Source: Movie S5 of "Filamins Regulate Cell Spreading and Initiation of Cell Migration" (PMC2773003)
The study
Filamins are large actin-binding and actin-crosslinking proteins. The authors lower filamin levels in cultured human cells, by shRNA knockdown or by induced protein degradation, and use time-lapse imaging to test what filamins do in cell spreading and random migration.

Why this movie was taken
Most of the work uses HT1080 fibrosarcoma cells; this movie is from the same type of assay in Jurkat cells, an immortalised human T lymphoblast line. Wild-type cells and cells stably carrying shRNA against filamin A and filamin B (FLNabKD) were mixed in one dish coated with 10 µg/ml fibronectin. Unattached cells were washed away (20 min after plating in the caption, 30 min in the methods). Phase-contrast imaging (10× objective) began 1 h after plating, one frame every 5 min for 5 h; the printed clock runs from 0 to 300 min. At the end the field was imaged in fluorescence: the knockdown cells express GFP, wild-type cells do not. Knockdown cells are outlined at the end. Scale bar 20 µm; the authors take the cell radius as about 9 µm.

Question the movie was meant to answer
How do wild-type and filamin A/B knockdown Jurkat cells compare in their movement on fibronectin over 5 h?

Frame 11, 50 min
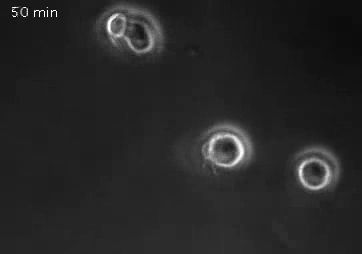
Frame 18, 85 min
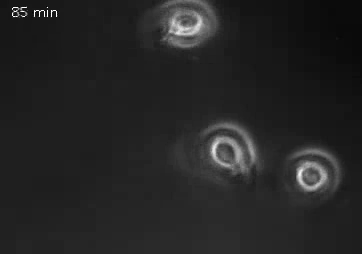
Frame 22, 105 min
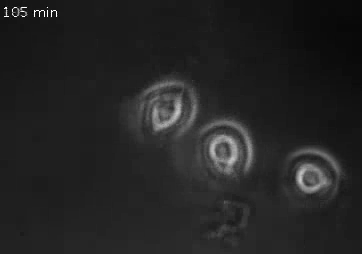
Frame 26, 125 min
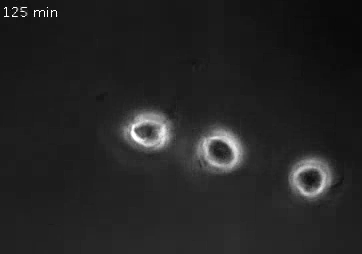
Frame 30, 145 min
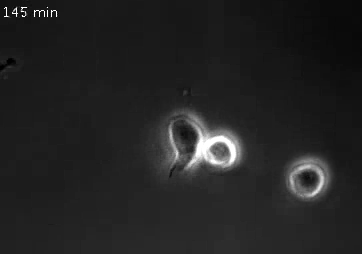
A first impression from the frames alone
A speck near the wild-type cell's start point is later drawn after the cell and may be the 'tethered bead', suggesting a cell-derived remnant or captured particle. Seen: by 50 min, after the wild-type cell has left its starting area, a small speck lies close to where it began. The speck keeps nearly the same place to about 130-135 min, although the cell crawls back over this area at about 95-100 min. After 135 min, when the cell returns beside the middle cell, the speck shifts toward it: clearly displaced by 145, against its upper edge at 155, beside it at 165-170. At 175-180 a strand with a bead at its end lies at about this position and appears to lead to the cell rear. The bead is then drawn in and sits just behind the cell at 195. The notes treated the bead only from 175 min as a retraction fibre or tether and did not connect it to the earlier speck. Inference: the object may be a membrane remnant left during departure (as retraction fibres and migrasomes are in other migrating cells), or a particle on the fibronectin picked up by a thin tether formed when the cell crossed it. Identity across 5 min intervals and refocusing is likely but not certain. If real, the drag shows that pulling force reaches tens of micrometres behind the body through a barely visible link.

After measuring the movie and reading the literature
A crawling T cell draws along a speck
In one movie, a tiny speck that lay still on the dish for over an hour where a crawling T cell had started was later pulled along after that cell, probably on a thin strand; whether it came from the cell or was stray debris cannot be told.

The question was whether a speck left at a wild-type Jurkat cell's starting place is the bead later seen behind that cell. Everything here is one speck, one cell and one movie. Link and origin cannot be tested further on this film: it has no membrane label, 5 min gaps, and the spot is hidden before 45 min.

The speck is real. It appears at 45 min, when the cell uncovers the spot, some 20 to 30 noise units above background. Against the non-moving right-hand cell it holds its place within about 7 pixels for 75 min, and the cell crosses it at about 95-100 min without moving it. It was fixed to the dish.

Between 135 and 140 min, with the cell just below, it is next found 20 pixels nearer, rests there for two intervals, and from 155 min follows the cell. A dish mark stays still. Of 100 pixels travelled, 89 point to this cell; towards the middle cell the sum is negative. Some results weaken this. Jitter in the still phase also reaches p 0.045, though only 8 of 35 pixels point to the cell. The last four steps alone give p 0.21. One step is not towards the cell, and speck and cell speeds do not go together.

A strand from cell to bead is clear in two frames, 175 and 180 min. The bead-to-edge gap closes from 38 to 7 pixels by 195 min, but nearly half of the closing up to 190 min comes from the cell moving, and in the last step the bead is simply carried along. Towing and reeling are therefore about equally likely. I put the chance that bead and cell are tied at 80%, and that speck and bead are one object at 85%; passing debris at 135 min is the weak point.

Origin is open. Migrasomes are held on fibronectin by integrins in NRK cells and Jurkat cells leave microvilli particles on anti-CD3 surfaces, so a remnant is possible. Stray debris is at least as good: in 1 of 4 HT1080 movies a cell seems to take up settled debris. None of the four showed a bead drawn in on a strand.

The text passages read and Figures 2, 8 and 9 do not mention it. Nothing follows about filamin or about Jurkat cells in general. What is left as new is a single sighting of a T cell drawing along an object from its own starting place: sound but small, and of an ordinary kind.

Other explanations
1) Origin as stray particle picked up by the cell (about 55%). For: debris is plentiful here, and 1 of 4 HT1080 movies shows a cell taking up settled debris. Against: the speck lies under the cell's starting place.
2) Origin as cell-derived remnant, such as a migrasome-like body or piece of tail (about 45%). For: its position; fibronectin supports migrasomes in NRK cells. Against: leaving-behind is never seen, no marker, and migrasomes are described as largely stationary.
3) Two different objects (about 15%). For: 20 px jump in one 5 min interval, dark strand and several extra spots at f28. Against: one spot only at f29, smooth path afterwards. If true, the start-point link fails but the towed bead remains.
4) Bead not tied, carried by flow or free debris (about 8%). For: strand phase too short to be significant, loose dark rods resemble the strand. Against: debris shifts about 60-100 px per frame, the bead mostly 0-13 px with rests.
5) Drift, focus or codec (under 5% for the later motion): dish mark and right-hand cell are still. These do explain the slow raw creep at f10-25.

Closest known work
Nearest: PMC5674152 (opened, passages): migrasomes on retraction fibres of NRK cells, held on fibronectin by integrin a5b1, largely stationary. Same: dish-bound body behind a crawling cell on fibronectin. Differs: other cell type, labelled, not drawn along later.
PMC11473597 (opened, passages): review; migrasomes in many cells including immune cells, taken up by neighbouring cells or left stuck. Passages read do not describe a cell drawing one back.
PMC6128830 (opened, passages): Jurkat T cells leave microvilli particles on anti-CD3 surfaces. Same cell line; differs: TCR-triggered, not retrieved.
PMC11081009, PMC9023195 (search abstracts only): retraction fibres, migrasomes, uptake.
Left as new: only that one Jurkat cell on fibronectin later drew along an object that had lain still at its starting place. Not found in my 9 searches of open papers, which is weak evidence of absence.

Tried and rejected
Left-edge mark by darkest point failed (codec residue); right-hand cell used instead, bright mark from f27. Automatic speck census was swamped by halo rings and 343 short tracks; replaced by a local spot search at f26-35. Speck speed following cell speed: rejected (r -0.10). Slow creep before 125 min as pull: mostly dish drift. My earlier statement that the bead keeps approaching while the cell merely moves sideways is withdrawn: at f37-38 about 8 of 12 px of the closing comes from the cell.

